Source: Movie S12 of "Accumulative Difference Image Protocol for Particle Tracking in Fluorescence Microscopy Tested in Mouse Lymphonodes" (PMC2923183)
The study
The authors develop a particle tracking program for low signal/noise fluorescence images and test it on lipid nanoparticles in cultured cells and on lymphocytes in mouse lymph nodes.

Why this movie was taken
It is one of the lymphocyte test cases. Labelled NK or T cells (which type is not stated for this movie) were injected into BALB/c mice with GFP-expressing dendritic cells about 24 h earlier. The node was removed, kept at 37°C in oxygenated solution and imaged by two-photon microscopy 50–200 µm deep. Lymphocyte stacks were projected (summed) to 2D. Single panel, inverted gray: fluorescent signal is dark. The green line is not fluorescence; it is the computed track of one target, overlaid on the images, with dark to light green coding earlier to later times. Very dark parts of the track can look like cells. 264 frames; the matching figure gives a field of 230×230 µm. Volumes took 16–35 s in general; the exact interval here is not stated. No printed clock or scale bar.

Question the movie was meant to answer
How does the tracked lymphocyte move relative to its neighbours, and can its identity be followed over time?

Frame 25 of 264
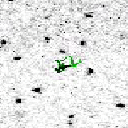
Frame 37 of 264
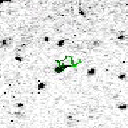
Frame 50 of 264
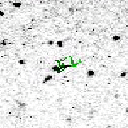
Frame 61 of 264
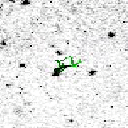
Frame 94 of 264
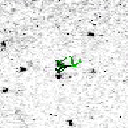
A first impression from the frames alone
A cell pauses, runs nearly 100 µm straight, then arrests at one spot for about 100 frames. Seen: the cell brightens almost in place at the far right (about frames 23-37), then runs left at roughly 1 µm per frame in a nearly straight line. It slows around frames 138-150 and stops above the target. One signal then stays within several micrometres of that spot until about frame 240, and moves off downward by frames 248-263. The stop comes before the climbing neighbour arrives (about frames 158-175), so collision with that neighbour cannot have caused it. Inference: run, arrest and restart suggest a stop signal fixed in the tissue, for example an unseen dendritic cell or stromal junction; at 16-35 s per volume the arrest would last about 27-58 min. That the neighbour then reached the same spot fits a shared stopping site, but chance is possible. The cell that stayed may not be the runner, because the two overlapped at about frames 175-203.

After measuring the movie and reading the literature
A lymphocyte runs, parks, then moves again
In an explanted mouse lymph node, one labelled lymphocyte (1 of 13 moving tracks) runs almost straight for about 100 micrometres, and a signal that is probably the same cell then stays within a few micrometres of one place for about 100 frames and moves off again at nearly the old speed; why it stopped is not known.

What stopped this cell cannot be tested: there is no dendritic-cell channel, no depth data and no stromal label, and the one test available, visits by other cells, was negative. The movement itself is real.

The lymphocyte appears near the right edge, brightening while it hardly moves (frames 25-37). That suits a cell rising into the imaged volume, so the reported opening pause is unproven. It then runs left for 57 pixels, about 102 µm at the stated field size, with straightness 0.97. Speed falls from 0.61 to 0.13 pixels per frame between frames 125 and 165. The signal stays within about 4 µm of one spot until frame 240, then leaves downward at 0.45-0.49 pixels per frame. Non-motile cells drift only 5-9 pixels over the movie, though unevenly.

The labelled neighbour did not start the stop: braking begins near frame 135, when it is about 15 pixels away. The two fuse at about 184-188 and part at about 203. The larger signal stays and the smaller leaves (areas 21 and 15 before, 22-24 and 12 after), favouring the runner as the stayer. Against this, the stayer's fitted shape changes (sigma 1.91 to 1.59), the leaver is about a quarter dimmer than the neighbour was, and greys are clipped. A swap keeps about 15%. Depth motion is unlikely to fake the whole stay, because it would need twice the imaged depth, but slow motion in depth is possible.

How unusual is it? Three of the paper's other movies are crops of this same stack. Together they give 13 mobile tracks: one stays over 100 frames, two stay 60 or more, five stay 40 or more. Two movies that did not register to the stack had only two usable mobile tracks, with stays of 25 and 33 frames. So there is no independent repeat. Two tracks pass the site, as at 15% of random points, and the second is the colliding neighbour.

CD8 T cells in uninflamed nodes are already known to include persistent and paused cells with states lasting many minutes, and NK-dendritic cell contacts over half an hour are known in this same setup, mainly after LPS. The source paper follows only the green target; this cell is an unmarked dot in Fig. 9.

The duration is 27-58 minutes at 16-35 s per frame; the usual 60-90 minute recordings make the low end likelier (inference). The result is one well-resolved example of known behaviour, cause unknown.

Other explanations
1. Identity swap in the merge (frames 184-203): about 0.15. For: overlap of about 20 frames, shape change of the stayer, clipped greys, and the automatic linker did mix the two there. Against: size and flux order preserved. Even with a swap, some labelled cell is at the site for about 45 frames before and about 37 after, but the single-cell run-stay-restart would then fail.
2. Movement in depth: about 0.07 for the whole stay. Inference from Methods: 10 slices of 5 µm; at run speed 100 frames would be about 90-100 µm, twice the imaged depth, without dimming. Slow or oscillating z motion cannot be excluded, since the stack is summed.
3. Drift or overlay artefact: under 0.02.
4. Cell-intrinsic pause: about 0.4; as good as contact on this evidence.
5. Neighbour caused the stop: about 0.05 for the labelled neighbour, since braking starts about 50 frames before overlap. It could have prolonged the stay; unlabelled cells cannot be excluded.
6. Shared stopping site: against. 2 tracks pass within 5 px, as at 15% of 3,000 random points; the second is the colliding neighbour.

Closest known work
Nearest: PMC4334969 (opened): CD8 T cells in uninflamed nodes are persistent walkers or essentially paused cells; each state lasts many minutes and runs and pauses are not well mixed. Same: long runs and long pauses. Differs: here one cell probably shows both states and returns, in a longer record; cell type unknown. 
PMC5009809 (opened; overlapping authors, same explant setup): dendritic cell-NK contacts of 15 min or more in about 1% of interacting cells at steady state and 12% after LPS, many over half an hour. Same: stay length and setup. Differs: dendritic cells imaged and 3D tracks there; neither here.
PMC4798282 (opened): T-cell hotspots visited more than a null model predicts. Differs: our site fails a visit test.
PMC4865483 (opened): review; T cells average above 10 µm/min, faster than our runner at about 2-5 µm/min. PMC5647329 (not opened, abstract): T cells alternate confined and straight migration in inflamed lung.
Left as new: only one more, long-recorded example.

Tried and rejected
Shared-site test: two visits, P=0.15, not above chance. Two other resting spots had 3 and 2 tracks (13/61/76 near (102,142); 9/67 near (92,70)). Splitting of one cell's track may explain some of this, but I did not prove it, and it is no evidence for the runner's site. Six-frame registration gave false offsets; full-stack registration replaced it. The linker mixed runner and neighbour near the merge, so the seeded tracker and two-Gaussian fits gave the key numbers. Tracks 16 and 37 and similar, with almost no drift beside the green overlay, are probably overlay remnants; they inflate the 30 examined tracks but not the 13 mobile ones. The opening 'pause' was rejected as unproven. The 13 mobile tracks depend on one threshold, and cells leaving the field have cut-off stays, so stay counts are lower limits.

